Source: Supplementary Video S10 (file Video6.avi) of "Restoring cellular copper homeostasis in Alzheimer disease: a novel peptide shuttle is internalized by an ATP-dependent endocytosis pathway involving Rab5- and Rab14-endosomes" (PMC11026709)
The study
The authors designed a peptide, AKH-αR5W4, that binds Cu(II) and carries a cell-penetrating sequence, with the aim of correcting copper imbalance in Alzheimer's disease. They ask how it enters cultured cells and which compartments it passes through, using drugs, siRNA and GFP-tagged Rab proteins.

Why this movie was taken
It belongs to the tests in PC12 cells, used as a sympathetic neuronal model. Living cells transiently express Rab5-GFP (green), a marker of early endosomes; transient expression means not every cell need be green. Red is the peptide labelled with Rhodamine B, given at 10 µM for 5 min and then washed out. Single merged confocal view. The printed clock (min:s after washout) runs from 00:00 to 19:50 over 120 frames, about 10 s apart, although the caption says 30 s. No scale is given.

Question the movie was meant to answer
Where is the peptide relative to Rab5-GFP over time after washout, and do the two signals overlap or not?

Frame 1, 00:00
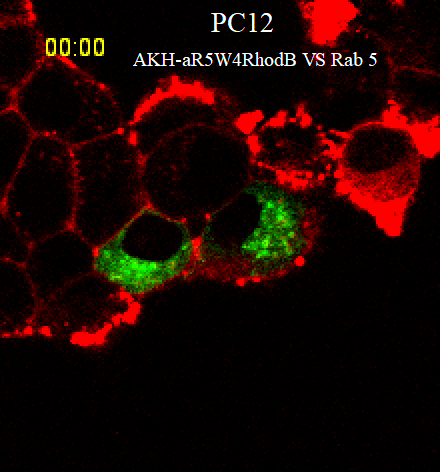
These PC12 cells, packed into an island with shared borders, are at the first step of uptake: most of the peptide is still at the cell surface. AKH-αR5W4 carries arginines and tryptophans, and peptides of this type are known to bind anionic surface sugars and lipids, then enter by endocytosis or by crossing the membrane directly. Rab5 is a GTPase that, when GTP-bound, sits on early endosomes and drives their tethering and fusion, so peptide entering by endocytosis should meet Rab5 within minutes.

Just after washout, the peptide traces the plasma membranes between neighbours and forms heavy patches, mainly on exposed cell edges, probably where peptide reached the membrane most freely or aggregated. These patches are saturated, so their peptide content cannot be compared. Only faint specks lie inside most cells. One unlabelled cell instead has peptide spread through its cytoplasm but largely excluded from its nucleus, which could mean direct entry, a damaged membrane or many unresolved vesicles.

Two cells express Rab5-GFP, as brighter grains over a diffuse, probably partly cytosolic, pool around dark nuclei. Peptide mostly borders this Rab5 zone, with a few possible mixed specks inside it. The test is whether peptide now moves into Rab5-positive endosomes, and whether it stays there.

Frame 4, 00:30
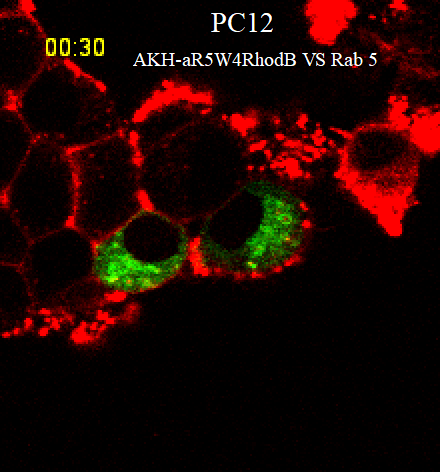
Peptide is probably now reaching a few early endosomes, though most is still at the surface. In the Rab5-GFP cell nearer the peptide-filled one, a mixed speck appears close to the outer membrane within about 10 s and is still in that area at 00:30. Deeper in, a few Rab5 grains look like small rings with peptide in or against them, as expected if peptide sits in the lumen and Rab5 on the surrounding membrane. These endosomes may have formed during the 5 min loading, and at this resolution close neighbours could also look mixed. Most Rab5 grains show no peptide.

Peptide also lies in discrete beads along that cell's free edge, either membrane clusters or vesicles just beneath it. The stronger cell borders, and the patches now spread across a neighbour that was ringed by them, changed together in the last 10 s, so a focus shift is likelier than sudden uptake. The peptide-filled cell still largely excludes peptide from its nucleus.

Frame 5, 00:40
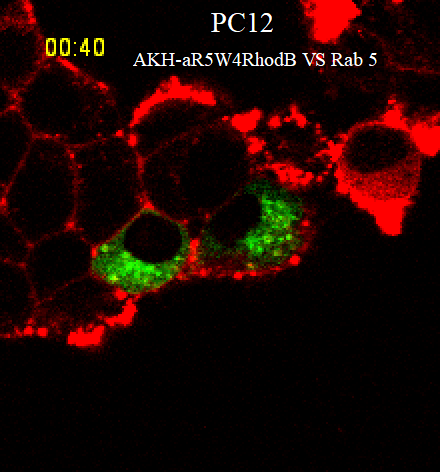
The cells show no clear new uptake in these 10 s; most peptide is still at the surface. The neighbour that seemed covered by patches is again a dark interior ringed by them, and borders across the island thinned together. This supports the focus-shift reading: the patches lie on that cell's surface.

In the Rab5-GFP cell nearer the peptide-filled one, the ring-like grain holding peptide is no longer recognisable, while a mixed speck persists near the lower edge. Early endosomes move and this optical plane changed, so the loss does not show that peptide left a Rab5 compartment. Dim peptide now fringes this cell outside the Rab5 zone, perhaps as sloping membrane or as vesicles without detectable Rab5.

The peptide-filled cell has a smoothly graded cytoplasm and a sharply outlined, peptide-poor nucleus. Free peptide this small should pass nuclear pores, so much of it is probably held on membranes, in vesicles or by cytoplasmic binding.

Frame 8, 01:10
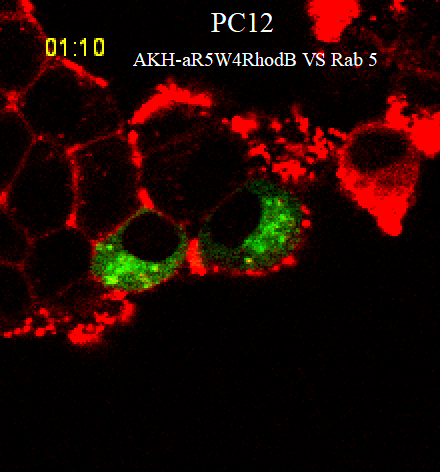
Peptide and Rab5 now appear to share at least one early endosome for tens of seconds. Near the lower edge of the Rab5-GFP cell closest to the peptide-filled one, the dim mixed speck becomes compact and bright by 01:00 and is still there at 01:10, barely moving. Chance passage of two separate vesicles would probably have split the signals by now, so a Rab5 endosome carrying peptide is likelier, though two tethered vesicles would look the same. Its brightening could mean fusion with other peptide vesicles, or just better focus. A few mixed specks also lie within the other Rab5 cell's cytoplasm, but most Rab5 grains in both cells still lack visible peptide.

The dim fringe outside the Rab5 zone has thinned while several borders thickened and the peptide-filled cell's nuclear outline blurred. Focus is probably shifting again, so the fringe was more likely sloping membrane than Rab5-negative vesicles.

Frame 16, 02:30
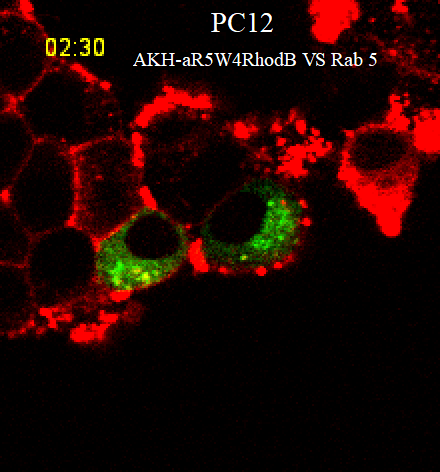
Peptide is probably now sharing more of the early endosomes, in both Rab5-GFP cells, while most of it remains at the surface. In the cell nearer the peptide-filled one, the mixed speck near the lower edge can be followed through to 02:30 with little net movement, which strengthens the case for one Rab5 endosome holding peptide. A second, more peptide-rich speck appears in the upper part of its Rab5 zone by about 01:40 and is still there at 02:30. In the other Rab5 cell, mixed grains in the lower cytoplasm become clearer from about 02:00. New arrivals, or fusion of peptide-carrying vesicles with Rab5 endosomes, would explain this, though dense Rab5 grains there make chance overlap likelier.

Peptide along the first cell's free edge now sits in rounder, separate beads, either membrane clusters or vesicles just inside; none is clearly seen travelling inward. An unlabelled neighbour's interior haze comes and goes, so it probably reflects focus rather than entry.

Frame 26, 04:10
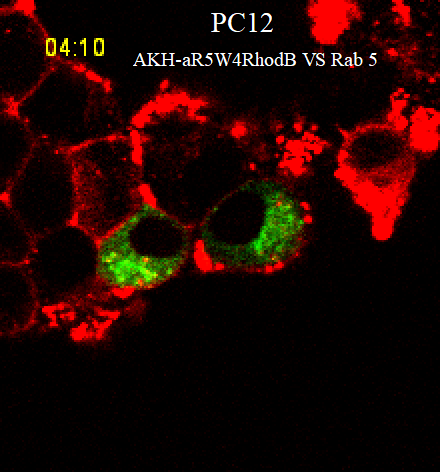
Peptide is probably collecting in a few endosomes whose signal is shifting from Rab5-rich toward peptide-rich. In the Rab5-GFP cell closest to the peptide-filled one, two small peptide-dominated specks lie near the lower edge by 02:50, where one Rab5-rich mixed speck sat at 02:30. One or both recur until 03:50, but neither is clear at 04:10. The earlier single-endosome reading is therefore less secure: that endosome may have divided or gained a neighbour.

The higher speck recurs within the Rab5 zone through 04:10 and is now the better candidate for a lasting association. The other Rab5 cell also has several peptide-rich specks at 04:10 amid its dense Rab5 grains. Peptide delivery by fusion would raise the peptide share, as would Rab5 release, which in other cells accompanies maturation to Rab7-positive late endosomes. Vesicle movement or focus could do the same, and Rab7 is not marked here.

Most peptide remains at the surface, and the peptide-filled cell still largely excludes it from the nucleus.

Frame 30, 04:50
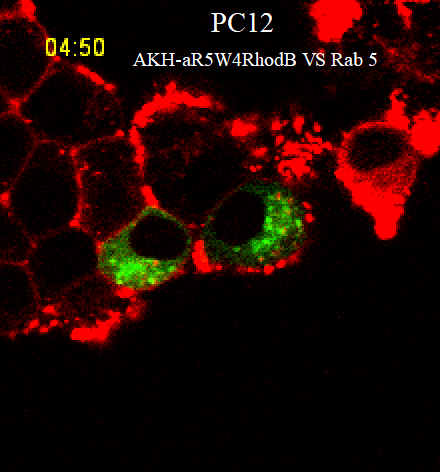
Peptide and Rab5 now appear to stay together in at least one endosome in each expressing cell. In the cell closest to the peptide-filled one, the upper speck remains within the Rab5 zone through 04:50, now more than three minutes after it first appeared, if it is the same endosome. In the other cell, a peptide-rich speck just below the nucleus holds its place throughout these 40 s, which argues against vesicles merely passing. Since both barely move, they are probably tethered or caught in crowded endosome clusters. Neither clearly loses its Rab5 surroundings, so maturation out of the Rab5 stage is not supported here, though the dense Rab5 signal could hide it.

More mixed specks are visible in the first cell by 04:50, but Rab5 grains sharpened too. Between 04:30 and 04:40 an unlabelled neighbour's haze cleared and nearby patches narrowed together, so a focus shift may have revealed existing endosomes. Most peptide is still at the surface.

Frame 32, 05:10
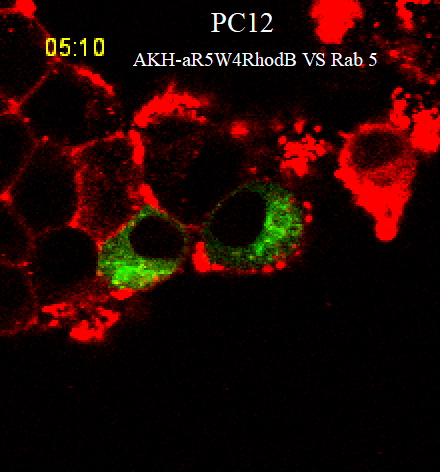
The cells show no clear new uptake over these 20 s, and the peptide-Rab5 associations I was following can no longer be confirmed. Both Rab5-GFP cells look much the same at 05:00. By 05:10, the speck just below the nucleus of one and the upper speck in the other are no longer distinct. A mixed speck does lie near the lower edge of the first cell, but I cannot tell whether it is the same endosome displaced or another one coming into view.

Their loss should not be read as recycling or as maturation beyond Rab5. In the same 10 s an unlabelled neighbour's haze returned, the surface patches changed outline and the Rab5 grains blurred, so the optical plane probably moved. That also best explains the dim signal now over the nucleus of the peptide-filled cell: out-of-focus cytoplasm rather than nuclear entry. The Rab5-GFP cells' nuclei remain dark, and most peptide is still at the surface.

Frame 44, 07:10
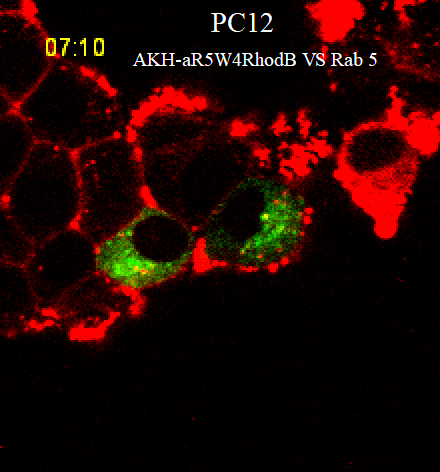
Peptide-carrying endosomes move inward and toward each other in the cell with dense Rab5 grains. At 06:10 a peptide-rich speck lies just inside its lower edge, and a mixed one sits below its nucleus. Over the next minute the outer speck travels inward by about a seventh of the cell's width while the nucleus holds still, and by 07:10 the two nearly touch. Its local Rab5 signal more than doubles by 06:40 and then eases. Rab5 recruitment or fusion with a Rab5 vesicle would explain that rise, though it also enters a denser Rab5 area. Transport along microtubules is the probable cause of the approach. Its departure from the membrane itself is not seen.

In the cell closest to the peptide-filled one, peptide-rich specks recur across the Rab5 zone from about 06:10. A bright Rab5 grain beside its nucleus, seen from about 05:50, gains peptide at 07:10. Fusion could do this, but so could a neighbour coming into view, since nuclear profiles and surface patches changed too.

The peptide-filled cell's nucleus is dark again, supporting out-of-focus cytoplasm as the cause of its earlier haze, but its cytoplasm has brightened since washout. Most peptide remains at the surface.

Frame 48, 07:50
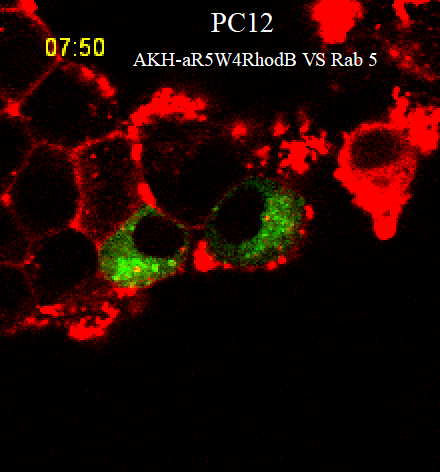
Two peptide-carrying Rab5 endosomes appear to join in the cell with dense Rab5 grains. The pair that had approached each other below the nucleus touches at 07:20 and is a single mixed speck from 07:30 to 07:50. Early endosomes are known to fuse with each other with Rab5's help, so fusion is the likelier reading, although one could have slid over the other or left the plane. The peptide signal is too near saturation to show whether contents were pooled.

In the cell closest to the peptide-filled one, the mixed grain beside the nucleus keeps its peptide while its Rab5 signal falls by roughly 40% between 07:30 and 07:50, with little change around it. Leaving the focal plane should dim both, so Rab5 release is a real possibility here, as is separation of two touching vesicles.

Two peptide-rich specks in that cell's lower cytoplasm hold their place until about 07:40 with little Rab5 signal, possibly vesicles that have not met Rab5 or have passed beyond it. Unlabelled neighbours also contain discrete peptide specks, probably endosomes, so uptake seems not to depend on extra Rab5. Most peptide remains at the surface.

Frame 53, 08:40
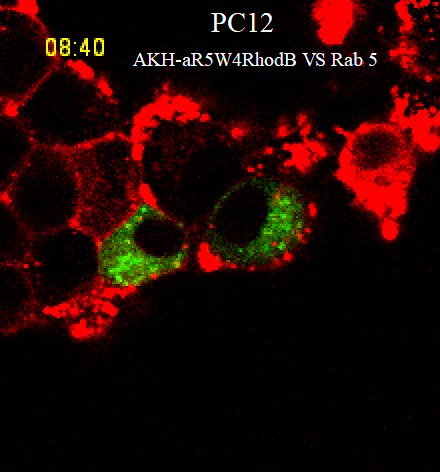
Peptide stays with Rab5 in one endosome or tight cluster after the apparent joining. In the cell with dense Rab5 grains, the mixed speck below the nucleus is almost stationary from 07:30 to 08:30, and peptide has been followed at this site since about 06:00. That fits a peptide-carrying endosome better than vesicles passing by. A different, peptide-rich speck appears near this cell's lower edge at 08:10 and stays through 08:40, with no more Rab5 than its surroundings. It could be a newly formed vesicle that has not met Rab5, one past that stage, or one brought into focus.

By 08:40 the mixed speck is no longer distinct. The nucleus and an unlabelled neighbour's haze changed in the same 10 s, so it probably left the focal plane. The other Rab5 cell now shows several peptide-rich specks among or beside its Rab5 grains, some possibly lacking Rab5.

The peptide-filled cell's nucleus has been hazier since 08:20, several times brighter than at washout, while the Rab5 cells' nuclei stay dark. Glare or blur from its brightening cytoplasm may suffice, but some nuclear entry is possible. Most peptide remains at the surface.

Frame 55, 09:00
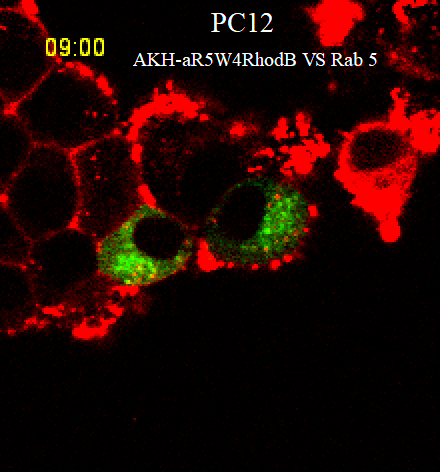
Peptide again sits within the Rab5 compartment of the cell with dense Rab5 grains, in several endosomes or one crowded cluster. Mixed specks return to its lower cytoplasm by 08:50 and form a tighter group of mixed and peptide-rich points by 09:00. This weakens Rab5 release as the reason for the loss at 08:40, although I cannot match these specks to the earlier one. Clustering fits early endosomes tethering and fusing, but an unlabelled neighbour's haze cleared in the same step, so refocusing probably revealed much of it.

In the other Rab5 cell, a peptide-rich speck near the upper side of the nucleus stays within the Rab5 zone throughout these 20 s, while specks nearer the free edge are less distinct.

Unlabelled neighbours now show discrete peptide specks where haze had been, consistent with endosomes forming without added Rab5. The peptide-filled cell's nucleus is clearer again, so part of its haze comes and goes with focus, but it does not return to the darkness it had at washout. Slow nuclear entry or glare from the brighter cytoplasm is therefore not excluded. Most peptide remains at the surface.

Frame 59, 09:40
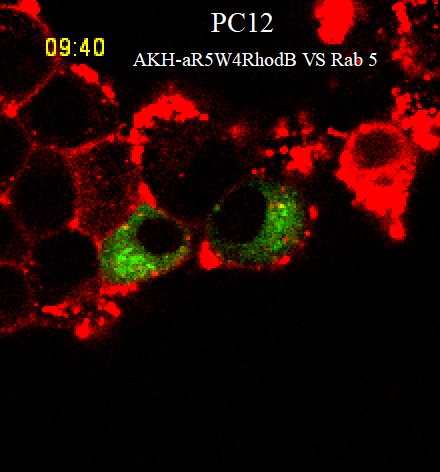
Peptide now appears to share at least one Rab5 endosome, or a tight endosome pair, for the whole 40 s in the cell closest to the peptide-filled one. Two neighbouring specks beside its nucleus barely move from 09:00 to 09:40, and both go from peptide-rich to strongly mixed by 09:20; the upper one stays so. Rab5 recruitment or fusion with a Rab5 endosome would do this, the reverse of Rab5 release, though overlapping neighbours could too. In the other Rab5 cell, the lower cluster becomes indistinct while an unlabelled neighbour's haze returns, so it probably left the plane.

The peptide-filled cell carries a thin process resembling a filopodium or retraction fibre: a stub at 09:00, longer by 09:20, and at a different angle by 09:40. A similar process was already there in the first minutes, reaching toward the neighbouring patches at 01:20 and standing out again at 03:10. It is therefore an old structure that swings or passes through focus rather than clear new growth, and it says little about the cell's health. This cell's nucleus still holds less peptide than its cytoplasm but is several times brighter than at washout, unlike the Rab5 cells' nuclei. Most peptide elsewhere is still at the surface.

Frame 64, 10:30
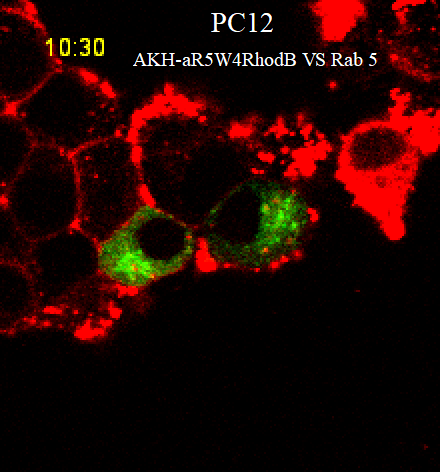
Peptide stays with Rab5 in the pair of specks beside the nucleus of the cell closest to the peptide-filled one. Both can be followed from 09:00 to 10:30 with little movement. Each is missing or dim in single frames, the upper at 09:50 and the lower at 10:20, but each returns at nearly the same place with Rab5 mostly at or above its surroundings. About 90 s at one site suits peptide inside early endosomes, or vesicles tethered to them, better than chance crossings. The single-frame dips are probably focus or small vertical movements. In the other Rab5 cell, mixed specks return to the lower cytoplasm by 09:50 and recur through 10:30. A neighbour's haze cleared by 10:30, so focus may account for part of this.

The peptide-filled cell's thin process reaches the neighbouring peptide patches at 09:50, is shorter by 10:00, and is scarcely distinct at 10:30. Since it has come and gone since the start, retraction cannot be told from leaving the focal plane. This cell's cytoplasm has brightened steadily since washout and is now mostly saturated, so it is gaining peptide in the plane even though free peptide was removed. Most peptide elsewhere remains at the surface.

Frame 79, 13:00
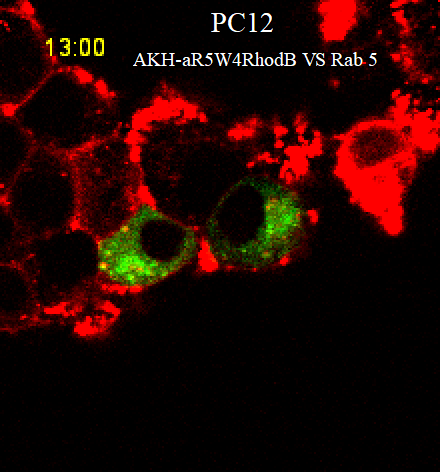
Peptide stays associated with Rab5 endosomes in both expressing cells. In the cell closest to the peptide-filled one, the earlier perinuclear pair is lost by about 11:10, but a strongly mixed speck is clear at the same side of the nucleus from 11:50 and can be followed to 13:00, over a minute, with Rab5 above its surroundings. Peptide inside one Rab5 endosome, or a stable pair, would give this. In the other Rab5 cell, mixed specks lie in the lower cytoplasm at 12:10 and also near its border with unlabelled neighbours by 13:00. Newly formed endosomes could explain this, but focus also shifted.

The peptide-filled cell has become largely saturated, and its nucleus is now several times brighter than at washout while the Rab5 cells' nuclei have not changed. Continued entry with some nuclear access would do this; so could glare and blur from the bright cytoplasm as the plane slowly shifts. A small peptide-poor area just beneath its nucleus fills in by 12:00, and another at the cell's side becomes clear, perhaps vacuoles or organelles excluding peptide. Its thin process comes and goes roughly with a neighbour's haze, as expected of an existing process moving through focus. Most peptide elsewhere remains at the surface.

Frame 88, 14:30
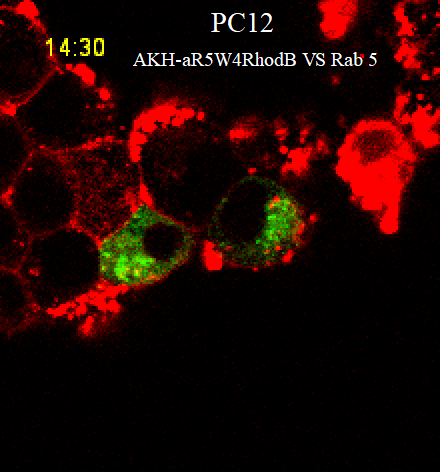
Peptide builds up in one perinuclear structure of the Rab5 cell closest to the peptide-filled one, while its neighbour stays mixed. Of the two specks beside the nucleus, the upper, which is probably the one seen at 13:40, goes from mixed to peptide-dominated by 14:30: its peptide rises while its Rab5 signal falls by about 40%. The lower keeps both signals. Peptide delivery by fusion with Rab5 loss during maturation would fit the upper one, but it lies at the margin of the Rab5 zone, so a small movement out of dense Rab5 signal could look the same. A second group appears along the outer side of the Rab5 zone from about 13:40 and is strongest at 14:30, with little Rab5 in some members, perhaps newly internalised vesicles. At 14:30 surface patches and the peptide-filled cell's outline also changed, so focus contributes to that last step.

In the other Rab5 cell, mixed specks recur in the lower cytoplasm, with no clear increase.

The peptide-filled cell's thin process again comes and goes, while its peptide-poor rounded area persists. Its nucleus still holds less peptide than its cytoplasm but keeps brightening, whereas the Rab5 cells' nuclei stay dark. Most peptide elsewhere remains at the surface.

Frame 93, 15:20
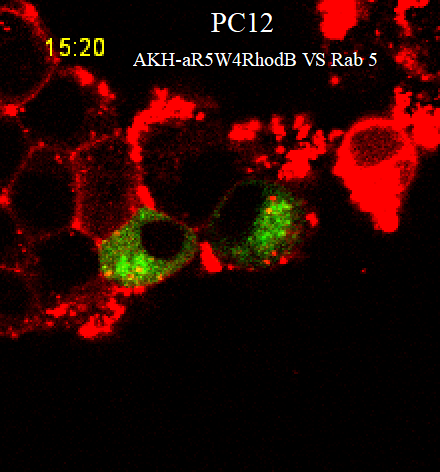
Peptide stays in the perinuclear Rab5 zone of the cell closest to the peptide-filled one, but the build-up I suggested at its outer edge is not sustained. The two specks beside the nucleus can be followed through these 50 s with little movement. The upper stays peptide-dominated, with no Rab5 enrichment over its surroundings. The lower stays mixed: its Rab5 signal dips at 15:10 and recovers at 15:20 while its peptide is steady. Such a brief dip is more likely grain overlap or focus than Rab5 leaving and returning. Two neighbouring structures with different Rab5 content thus persist side by side, as expected if one is an early endosome and the other a carrier with little Rab5. The outer group fades, partly returns at 15:10 and is dim again at 15:20, so its earlier rise was probably vesicle movement or focus.

In the other Rab5 cell, mixed specks in the lower cytoplasm look more separate by 15:20. Its nuclear profile widened and nearby borders sharpened, so a changed plane may simply resolve existing endosomes better.

The peptide-filled cell's peptide-poor rounded area is clear, but its nucleus is far brighter than at washout, so peptide is no longer so sharply excluded there or cytoplasmic glare now covers it. Most peptide elsewhere remains at the surface.

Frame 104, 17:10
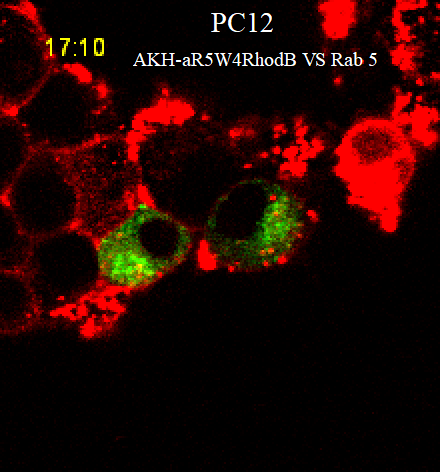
Peptide stays with Rab5 in what is probably one slow-moving endosome, or a tight pair, beside the nucleus of the expressing cell closest to the peptide-filled one. The lower, mixed speck from 15:20 is followed in every frame to 17:10, almost two minutes, drifting only slightly, which suits peptide inside a Rab5 endosome better than a chance crossing. Its Rab5 signal fluctuates around the level of the dense zone it sits in, so touching vesicles remain possible. Its upper partner stays peptide-dominated with no Rab5 enrichment, is lost at 16:20, returns by 16:30 and remains at 17:10. It may be a tethered carrier with little Rab5 or one past the Rab5 stage; its return suggests it left the plane, since nuclear profiles also changed briefly at 16:20.

A few peptide-rich or mixed specks also lie near that cell's lower edge at 17:10. In the other Rab5 cell, mixed specks blur into the dense grains. A wider nucleus in the first cell and blurrier borders among neighbours at 17:10 point to another focus shift, so this last blurring does not demonstrate Rab5 release. Most peptide remains at the surface.

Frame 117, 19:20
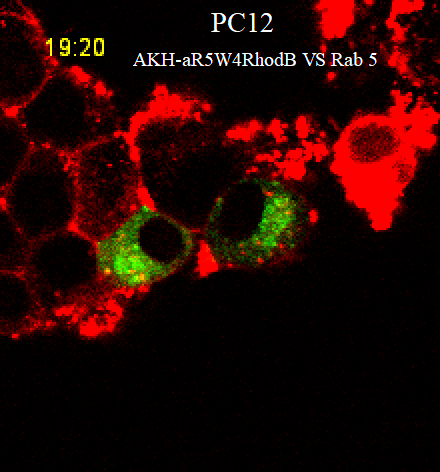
Peptide stays in a long-lived structure at the margin of the perinuclear Rab5 zone in the expressing cell closest to the peptide-filled one, nearly 20 min after washout. The upper speck beside the nucleus is followed from 17:10 to 19:20 at nearly the same place. Its Rab5 signal rises to about that of its surroundings around 17:30 to 18:10 and then falls again, without ever standing out. A peptide carrier lying beside Rab5 endosomes, with changing overlap, explains that better than a Rab5-coated endosome; one past the Rab5 stage is also possible. The lower, mixed speck is lost by 17:30, with a mixed speck farther into the zone from about 18:10. Peptide-rich and mixed specks also gather in that cell's lower cytoplasm around 18:20 to 18:40, then become sparser. In the other Rab5 cell, mixed specks near the lower edge stand out more by 19:20.

Surface patches above the first cell strengthen by 18:20, probably from refocusing rather than new binding, since free peptide was washed out. The peptide-filled cell's nucleus is now roughly ten times brighter than at washout, though still below its saturated cytoplasm; glare or nuclear entry could each contribute. Most peptide elsewhere remains at the surface, so Rab5 overlap still involves only a minority of it.

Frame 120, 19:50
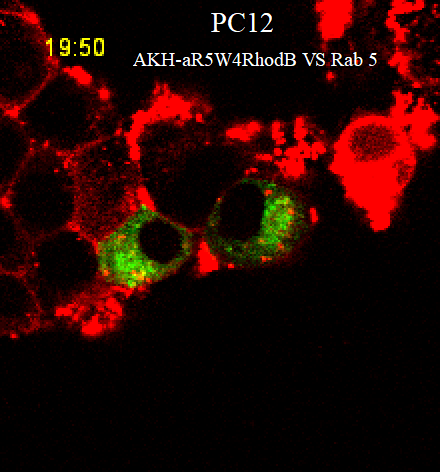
Peptide and Rab5 overlap in only a few endosomes as the movie ends. In the expressing cell closest to the peptide-filled one, the upper speck beside the nucleus stays in place through all 30 s, peptide-rich with no Rab5 enrichment, as expected of a carrier beside the early endosome cluster or one past that stage. A second mixed speck, farther out in the dense Rab5 zone, holds more peptide at 19:50. Fusion could concentrate it there, but one frame cannot exclude a grain coming into focus. In the other Rab5 cell, mixed specks persist near the lower edge.

A fragment of the peptide-filled cell's thin process reappears by 19:30 and is gone at 19:50. Its nucleus stays below its cytoplasm but is far brighter than at washout.

Across nearly 20 min, then, peptide reaches Rab5 endosomes early, and its displayed signal within the Rab5 zones roughly doubles. Yet its specks become less tied to Rab5-rich spots: about three quarters sat on them in the first 3 min, against some two fifths expected by chance, and about half do in the last 3 min. Gradual passage beyond Rab5 would give this, though blurring and crowding could add to it. Most peptide remains at the surface, perhaps feeding slow uptake.

